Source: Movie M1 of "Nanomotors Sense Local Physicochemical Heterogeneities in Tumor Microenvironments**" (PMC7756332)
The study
The authors embed human breast cells in a 3D gel of reconstituted basement membrane, inject helical silica nanomotors containing iron, and steer them with a rotating magnetic field from a Helmholtz coil. They use how the motors move to probe the matrix around cancer cells and non-cancerous breast epithelial cells.

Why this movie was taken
It is one of the single-culture recordings of motors driven near a cell. By file order the cell should be MDA-MB-231 (metastatic breast cancer) with uncoated motors. This is unsure: the file could instead be the HMLE (non-cancerous) movie, or the one comparing motors with and without a PFO surface coating. The view is a single greyscale transmitted-light panel with no fluorescent marker. Motors are helices a few µm long. Fields in the study were 50 to 250 gauss. No clock or scale bar is visible in the two frames checked; frame interval is unknown.

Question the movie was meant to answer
How does a driven nanomotor move in the matrix around a cell, and does its motion depend on its distance from the cell?

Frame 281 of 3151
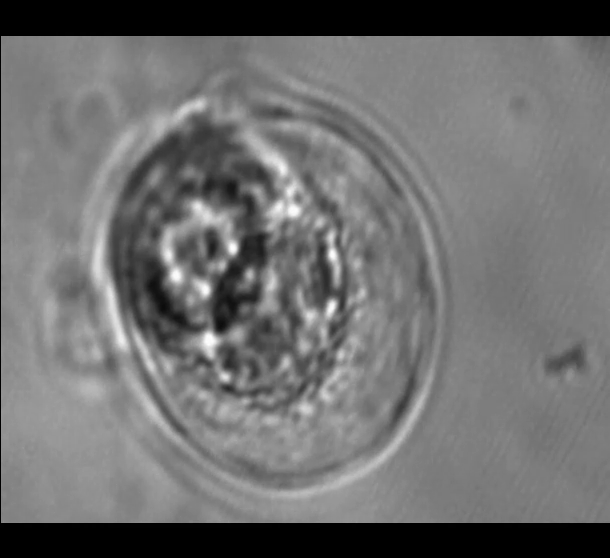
A single human mammary epithelial cell of the HMLE line, which is immortalised but non-cancerous, sits in a gel of reconstituted basement membrane, a mesh mainly of laminin and collagen IV. The title card before this frame names the cell and gives a 50 gauss, 5 Hz rotating field, the weak end of the study's range. Cells are known to remodel such a matrix by binding it through integrins, pulling on it, cutting it with proteases and adding secreted, often charged, glycans, so the matrix near a cell can differ from gel farther away, though it is invisible here. A helical motor turned by the field screws through this mesh, so stiffness, pore size or adhesion could slow or trap it. A non-cancerous cell is the comparison case: if trapping is special to cancer-modified matrix, the motor should stay mobile here even under weak torque.

The cell is rounded, with a smooth, unbroken edge and no clear invasive protrusion, apart from a slight peak at one pole. Its refractile granules, probably vesicles or lipid droplets, crowd toward one side around denser material, leaving a broad, organelle-poor rim opposite. That rim could be normal cytoplasm, swelling or a large bleb, so viability is uncertain. The small, dark, kinked body beyond the clear side is presumably the motor, about two to three of its own lengths from the cell surface. One frame cannot show whether it is moving or stuck.

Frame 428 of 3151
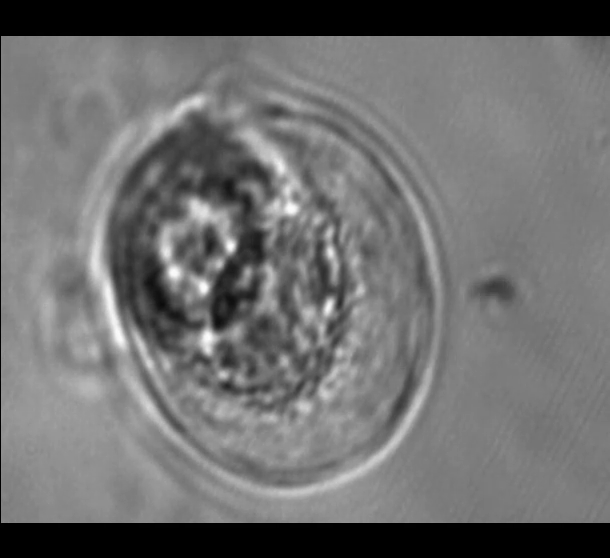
The motor is mobile, not stuck: it closes from roughly two and a half body lengths to about one from the cell surface. Its kinked outline keeps changing as it advances, as expected for a helix rotating with the field and screwing through the matrix. It first heads mainly toward the cell, then veers to run more along the surface. Its steps are uneven, but they show no steady slowing, so nothing here yet indicates trapping in the matrix close to the cell. The turn could be operator steering, a softer path through the gel, or a surface effect.

Fainter out-of-focus specks farther from the cell drift in a similar direction. They may be other motors driven by the same field, but bulk flow could also contribute to the movement.

The cell keeps its outline and granule arrangement, so the motor's approach causes no visible membrane deformation or contraction; viability remains unresolved.

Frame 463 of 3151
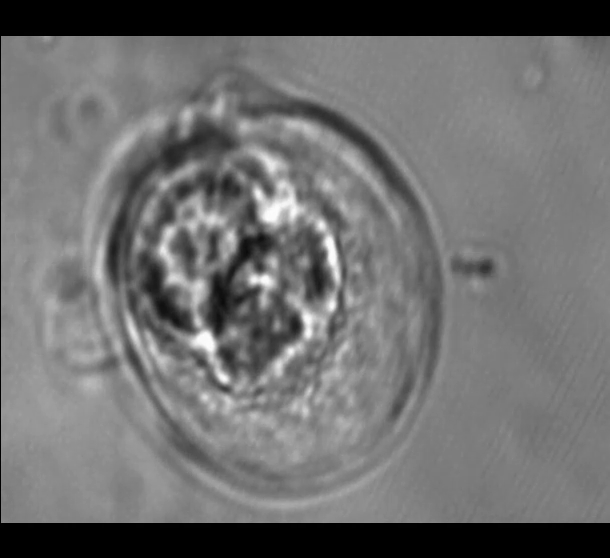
The motor keeps advancing and is still not trapped: its near end closes from less than one body length to a small fraction of one from the cell surface, while it also shifts along that surface. Most of its progress comes in the second half of the interval, so the matrix here does not progressively slow it. By the end its long axis points toward the cell, yet much of its travel is sideways to that axis. Pure screwing would not give this; steering, rolling or drift could contribute.

A defocused speck farther out moves in a similar direction but more than twice as far. Higher resistance near the cell could explain the difference, as could a different height or particle type. Other specks beside the cell stay put, arguing against uniform bulk flow.

The cell's apparent reorganisation is a focal change. This plane shows dense, sharply bounded internal compartments, perhaps nuclear lobes or vacuoles, and fine granules in the rim, making an empty bleb less likely. The cell shows no clear response.

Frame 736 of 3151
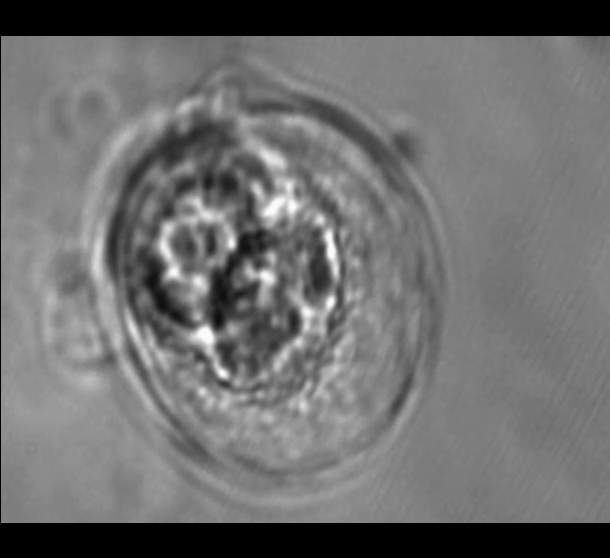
The motor reaches the cell's edge and keeps going, so proximity has not trapped it. It closes the last gap, overlaps the cell margin, then travels along the curved surface toward the pole with the slight peak, covering about four of its own body lengths in all. Its steps along the edge are at least as long as those during the final approach. Any binding to pericellular matrix must therefore be weak enough for the magnetic drive to overcome; firm adhesion would have stopped it.

Following the contour suggests guidance by the surface, perhaps rolling against it or taking a softer path beside it, but operator steering could give the same track. The motor ends blurred just outside the edge, so it has probably changed height relative to the focal plane, and its overlap with the margin does not prove contact.

The cell shows no lasting indentation or contraction. The sharper ring-like compartment inside it reflects a change of focus, so this close pass gives no evidence of a cellular response.

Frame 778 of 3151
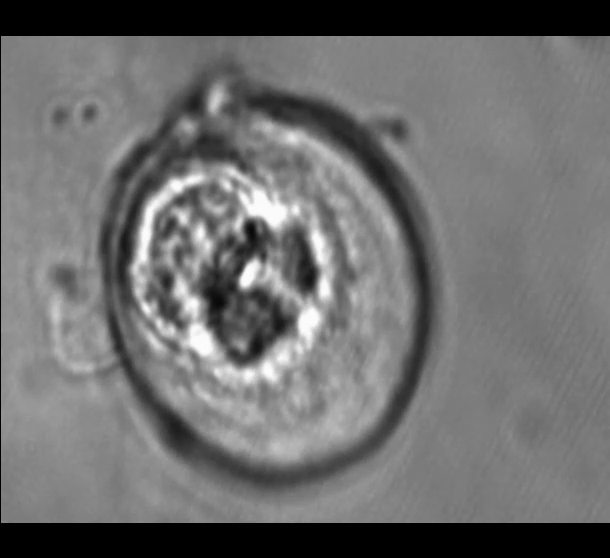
The motor has stopped making clear progress beside the cell. Its small offsets track the change in focal height, and it occupies the same place each time the same plane returns. It now resolves as a short body angled outward, with one end meeting the cell margin, so it lies at a different height from the plane of the last note, as suspected. Adhesion to pericellular matrix or membrane could hold it there, but the field may simply have been off or its direction held during refocusing. The earlier inference of weak binding therefore applies only to the track before this stop.

Within the cell, this height shows a refractile boundary around a granular lobe and denser material; because the view reverses with focus, it is not reorganisation. A thin-walled, clear bulge on the side away from the motor is sharper here. It was already faintly present, so it could be a bleb or attached vesicle but is not a response to the motor. Viability stays open.

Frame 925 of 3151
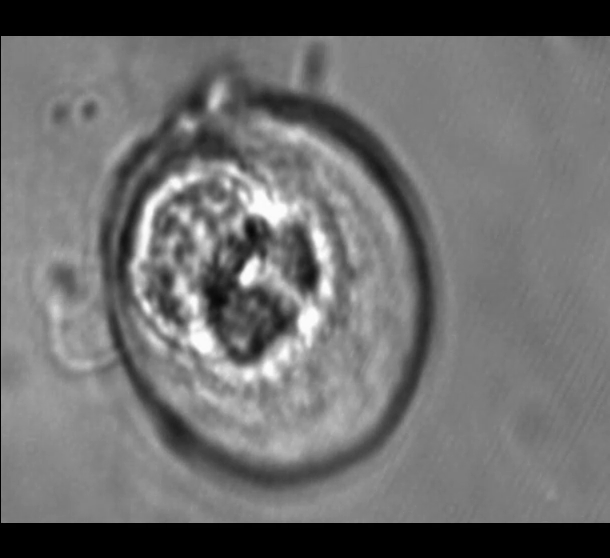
The motor is moving again along the cell surface, so the pause was not permanent adhesion. It travels about two body lengths toward the peaked pole, staying next to the margin while the focal plane holds steady. A field that was off or held during refocusing could explain the stop. A weak bond to pericellular matrix or membrane that the drive later broke remains possible.

Progress is uneven: the motor advances steadily, gains little while looking short and kinked, then swings into an elongated body standing roughly perpendicular to the margin. It then makes its largest shift, mostly sideways to its axis. That again argues against pure screwing; rolling, or torque tipping a motor with one end lightly held, are plausible. The paired specks across the cell stay put, arguing against bulk flow.

The cell keeps its edge, side bulge and main granule arrangement, with no visible dent or contraction where the motor passes. It therefore shows no response, and viability remains open.

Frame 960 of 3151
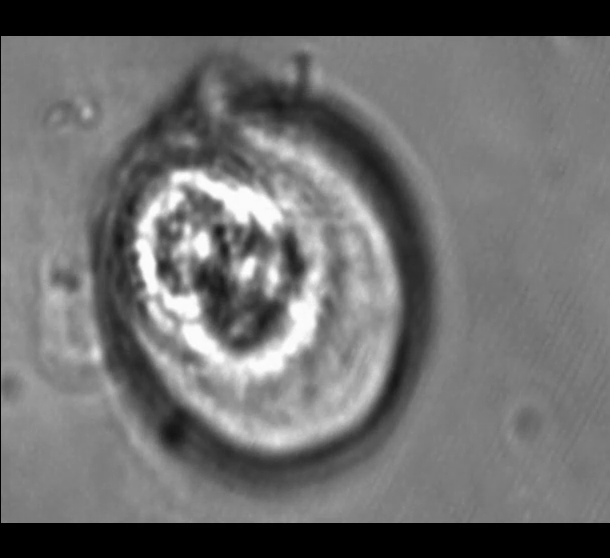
The motor has paused again at the cell margin near the peaked pole, so this interval shows neither propulsion nor escape. Its small displacement, well under one body length, comes with the focal change, and it holds position and orientation while the plane is steady. This second pause during refocusing makes a stopped or held field more likely than tethering to the pericellular matrix, though weak adhesion is not excluded. The motor resolves more sharply, as a short shaft with a broader outer end, so it probably lies nearer this plane than the one in which the cell's edge was crisp. Overlap with the broadened edge therefore still does not prove contact.

The cell has not contracted: its refractile inner boundary seems to tighten and brighten, then partly relaxes as the focus begins to return. A dark spot on the margin opposite the motor also sharpens; it was faintly present before and could be a vesicle or an attached particle. Viability remains open.

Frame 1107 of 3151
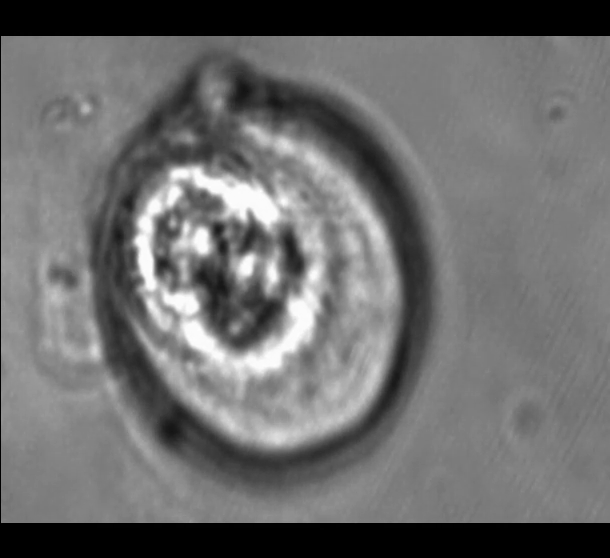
The motor is driven along the cell surface again and reaches the peaked pole, so the second pause was not lasting adhesion either. After holding briefly, it covers about two of its own body lengths, fastest mid-interval, and shrinks from an upright shaft to a compact dark body at the margin, probably by tipping end-on or changing height.

It then gains no clear ground at the base of the peak and may slip back slightly. The peak could obstruct it, pericellular matrix could hold it, or the field could have changed. A speck on the far side, probably another motor, enters on a similar heading and also slows, which favours a shared change in drive over purely local trapping. The paired specks barely shift, arguing against strong bulk flow.

The peak looks blunter, but the overlapping motor could cause this. The dark spot on the opposite margin briefly slides and returns, suggesting a loosely held particle more than a vesicle. The cell's interior shows no response.

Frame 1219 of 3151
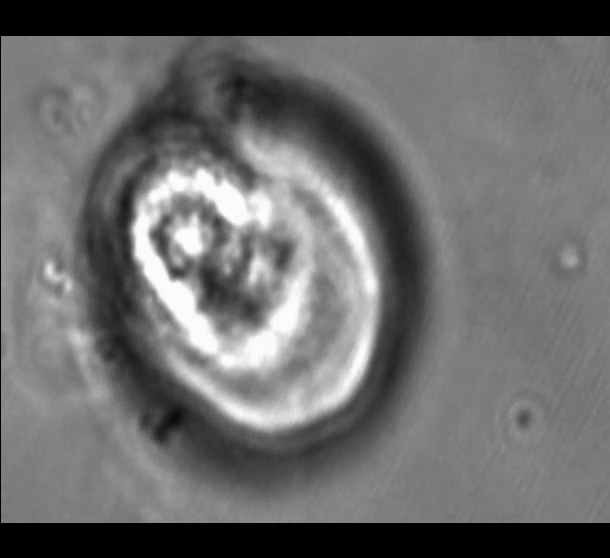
The motor is now held at the base of the cell's peak while the drive probably stays on, the best sign so far of a local block close to the cell. It draws out from a compact body into an upright shaft roughly one body length long, so it can still tip, yet it shifts only a small fraction of its length along the margin. Meanwhile two specks on the far side, probably other motors, travel in parallel at similar, somewhat uneven speeds, and the leading one leaves the view. This weakens the previous note's suggestion that a shared change in drive stopped the motor. A third speck nearby stays still, arguing against bulk flow.

Pericellular matrix could be gripping the motor, or the peak could be obstructing it; the change in posture while its place is kept would fit either. A different height in the gel or weaker magnetisation could also separate it from the moving specks.

The attached particle on the opposite margin now resolves as short and kinked, so it may be another held motor. The cell's interior changes with focus, with no clear response.

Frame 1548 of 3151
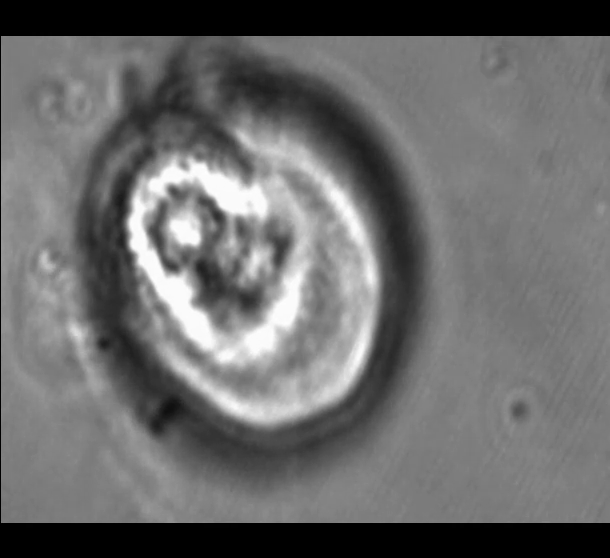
The motor breaks free of the hold at the base of the peak, so that block was temporary, not permanent trapping. It barely moves at first, standing as an upright or slightly tilted shaft, then crosses the peak and continues along the cell's other flank, covering two and a half to three body lengths at a fairly even pace. Weak adhesion broken by magnetic torque could explain this, as could an obstruction that it finally cleared. A far-side speck, probably another motor, also starts slowly and then moves more than twice as fast, so a change in drive could have helped.

Their directions differ: the speck heads roughly along the motor's upright axis, while the motor goes mostly sideways and follows the cell's curve. This strengthens the case for rolling or guidance by the cell surface over common steering alone. A second far-side speck stays nearly fixed, arguing against bulk flow.

The peak persists after the motor leaves, and the particle on the opposite margin remains held. The cell shows no clear contraction, lasting dent or internal response.

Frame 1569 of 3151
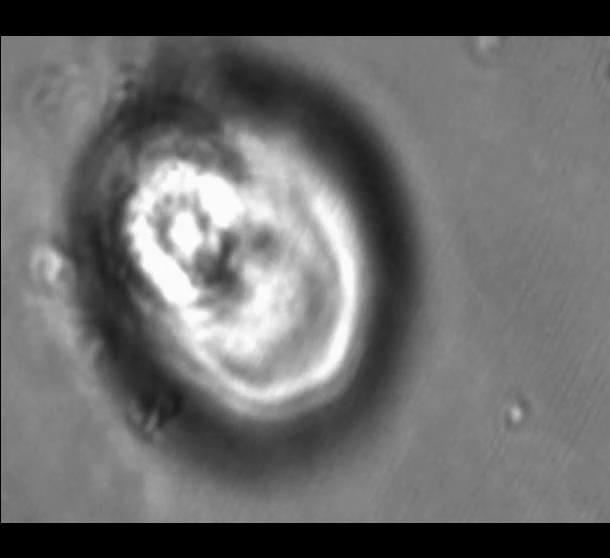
The motor makes no measurable progress along the cell's flank over this short interval, while a far-side speck, probably another motor, keeps moving. The speck advances by roughly half a motor length, and it moves even between moments at the same focal height, when the motor and a second far-side speck hold their places. The drive is therefore probably on, which weakens the idea that pauses during refocusing simply mean a stopped field.

This is not good evidence for a new hold in the pericellular matrix, however. At its average pace since leaving the peak, the motor would cover only about a fifth of its length here, little more than the offset refocusing produces.

The particle on the opposite margin also stays attached. The cell's refractile inner boundary breaks up and its granules blur, but this is a different optical plane, and the view reverses as focus returns. The cell shows no contraction or other clear response, and viability remains open.

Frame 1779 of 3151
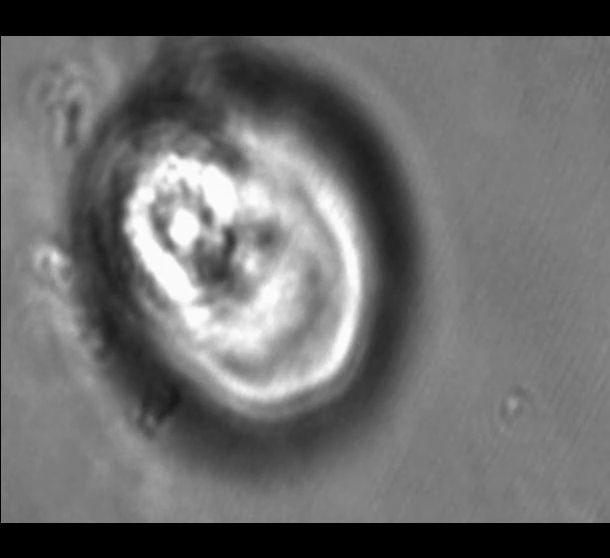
The motor resumes travel along the cell's flank and then appears to pull away from the surface, so the matrix beside this cell has not captured it. After little early movement it covers roughly one and a half body lengths, close to its pace since leaving the peak, which confirms that the last standstill was no lasting hold. It follows the curved margin as an upright shaft, makes its longest step mid-interval, backs up slightly, then shifts outward, mostly sideways to its axis, leaving a narrow visible gap.

This departure weakens the earlier case for guidance by the cell surface: contact may have shaped part of the track, but probable steering or field-driven rolling carried the motor off it. A height difference means the gap need not equal the true distance. The advancing far-side speck leaves the view early, while a second speck and the particle held on the cell margin stay put, arguing against bulk flow.

The cell keeps its outline, with no visible tether or membrane pulled outward; its changed interior contrast fits refocusing.

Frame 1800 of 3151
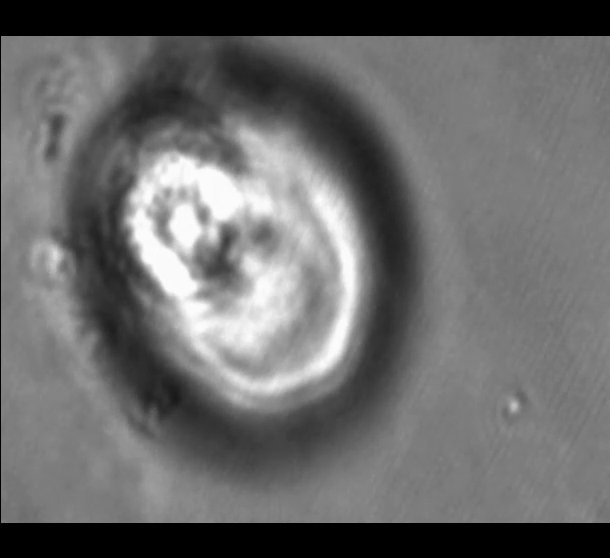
The motor stays free of the cell surface and keeps travelling along the flank, so the departure in the last note was not a brief excursion before being recaptured. It covers about half its body length, moving mainly parallel to the margin and slightly outward, and the gap widens a little. Little of this comes early; most follows around the refocusing, but the shift remains when a similar plane returns.

Its pace is a few times its average along this flank. Lower resistance away from pericellular matrix could explain that, but the interval is short, and earlier bursts or a changed drive make it weak evidence. The motor's path now lies closer to its long axis than in its recent sideways travel, so screwing may contribute more, alongside rolling or steering.

The far-side speck and the particle held on the margin stay put, arguing against bulk flow. The cell shows no contraction or pulled membrane; its internal contrast changes and largely reverses with focus.

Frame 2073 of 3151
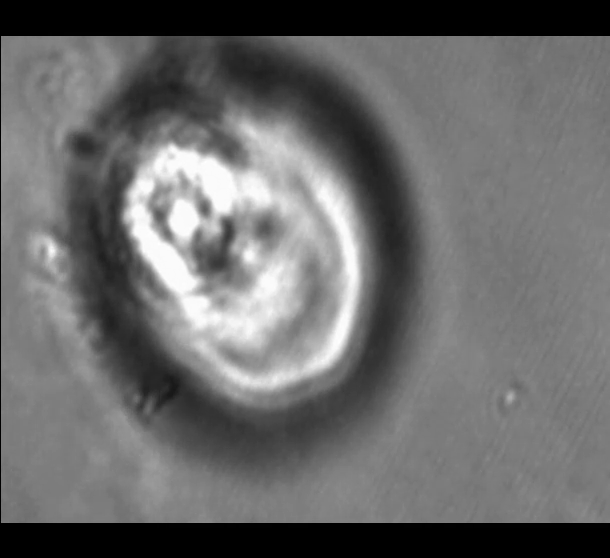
The motor turns back and re-enters the cell's margin, so its departure in the last two notes was temporary. First it swings from lying along the flank to pointing at the cell, hardly changing its distance. After a slow phase it crosses the gap, now mostly along its own axis. This fits screwing propulsion better than the earlier sideways travel, and the turn before the advance suggests deliberate steering. It shows no slowing as the gap closes, so stiffer or stickier matrix near the cell is not evident here.

At the margin it shortens to a compact, darker body, probably tipping toward end-on, and appears to slip back along the flank by about half a length. It is therefore not firmly held, though its overlap with the blurred margin does not prove contact.

The far-side speck and the margin-held particle keep their places relative to the cell, arguing against bulk flow. The cell shows no dent or contraction; its small internal contrast changes fit focus.

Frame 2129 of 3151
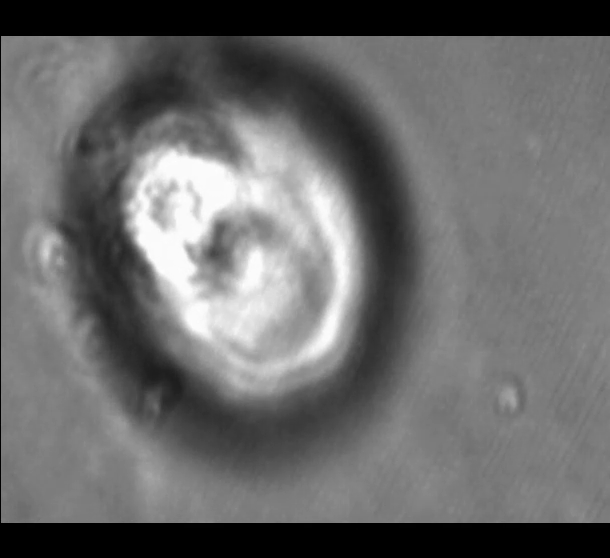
The motor makes no measurable headway at the cell margin, and the backward slip in the last note does not continue. Its small offset is no larger than those of the other margin-held particle and the far-side speck, all of which shift together with focus. At its earlier pace along this flank it would have covered about half its length, so this is a real pause, though a short one. Weak binding to pericellular matrix could hold it, or its axis may point into the cell surface, which would block screwing. Equally, the field may be off or held during refocusing, since no clearly moving motor shows that the drive is on.

The cell's granular lobe brightens and merges while a dark crescent appears beside it, but this accompanies one abrupt change of plane and partly reverses at the end. While the plane holds steady, its granules keep their arrangement and its margin shows no dent or contraction. The motor's presence therefore provokes no visible response; viability remains open.

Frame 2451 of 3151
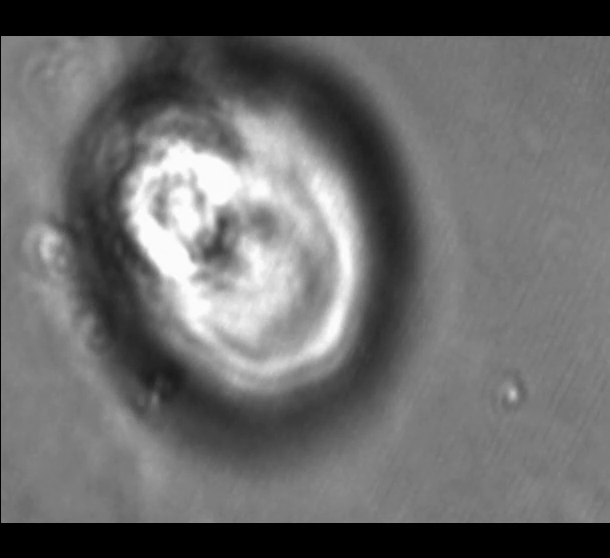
The motor resumes movement inward over the cell's margin, so the last pause was not firm capture. For roughly the first half of the interval it shifts back and forth near the margin. Then the dark, two-lobed body, about one motor long, advances steadily until it overlaps the edge of the granular lobe, about one and a half body lengths farther in. It turns between compact and elongated as it goes, so it is still tipping and rotating.

In the second half its pace is similar to that along this flank before, so a place this close to the cell does not slow it lastingly. The motor stays resolved where the cell's own edge is broad and blurred, so it probably lies above or below the cell's widest level and is passing over or under the cell; entry into the cell cannot be inferred. The early back-and-forth could be weak binding, an obstructing surface or steering. Faint out-of-focus specks on the far side keep moving, so the drive is probably on.

The other margin-held particle and the fixed far-side speck shift far less, arguing against focus or bulk flow alone. The dark crescent in the cell gradually breaks into patches, probably through slow focal drift. The cell shows no dent or contraction, and viability remains open.

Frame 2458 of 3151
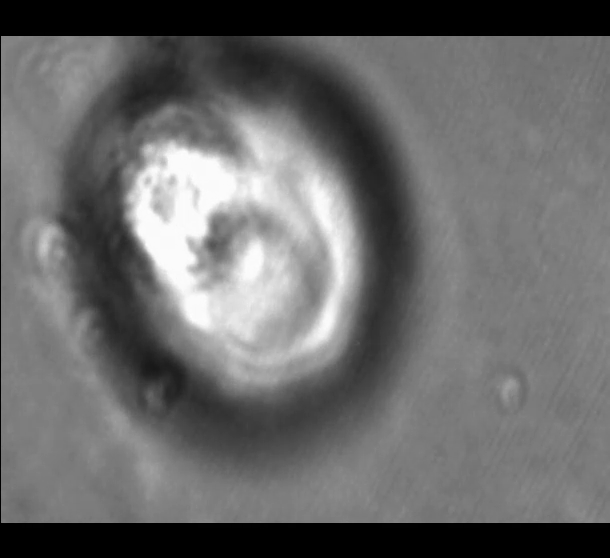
The motor shows no measurable travel over this very short interval, so its inward movement over the cell margin is neither extended nor reversed. The dark body overlapping the edge of the granular lobe loses contrast as the focal plane changes and cannot be placed precisely at the end. The bodies at the cell margin and the fixed far-side speck hold their places while their sharpness and contrast change. Too little time has passed to tell a hold in pericellular matrix from slow movement or a stopped field.

Inside the cell, the granular lobe brightens and merges, the dark patches rejoin into a crescent and a compact bright spot sharpens beside it. These changes come together after a steady start, across the whole view, which supports the focal explanation for the crescent's earlier break-up. The bright spot was already faintly present, so it is probably a refractile organelle or lensing, not an entering motor. The cell shows no dent or contraction.

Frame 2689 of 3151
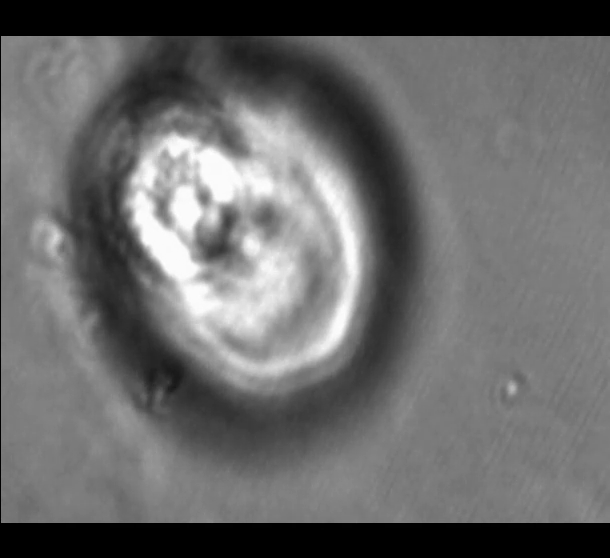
The motor keeps moving over the cell, so it is not captured here. A dark, two-lobed bar about one motor long lies over the margin of the granular lobe. It first shifts by well over half its length toward the peaked pole, then swings abruptly back over the lobe by a similar distance, and afterwards drifts slowly sideways and back. The quick swing after slow travel could be release of a weak hold on pericellular matrix or membrane, or a change of steering or height.

A faint out-of-focus speck on the far side, probably another motor, also travels during this time, so the drive is probably on. The margin-held particles and the fixed far-side speck stay still, arguing against bulk flow.

The new dark marks among the lobe's granules are therefore the motor seen above or below the cell, not granules rearranging; nothing shows that it is inside. The dark crescent separates into patches in one early step, together with sharpening of the far-side speck, then barely changes while focus holds, so that change is focal. The cell keeps its outline, with no dent or contraction.

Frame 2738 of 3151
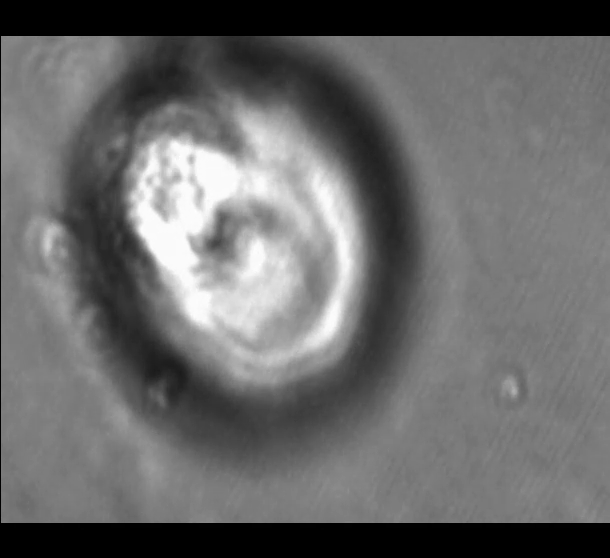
The motor makes little resolvable headway over the lobe of the cell during this interval of repeated refocusing. Its small offset is no larger than a change of plane could produce, and its outline merges with the granules behind it. A faint far-side speck, probably another motor, still advances by most of a motor length, so the drive is probably on. The standstill could therefore be weak binding to pericellular matrix or membrane, pressing against the cell, or travel in height, and the interval is too short to choose.

The cell's dark patches, bright spot and inner boundary change twice and return almost exactly each time the same plane comes back, before a different plane rejoins the patches into a crescent. This firmly supports optical sectioning over organelle movement. The granules that stay visible regain their arrangement as well. Such still granules could mean crowded, gel-like cytoplasm or an inactive cell, but the interval is short and the lobe partly saturated, leaving viability open. The cell shows no dent or contraction.

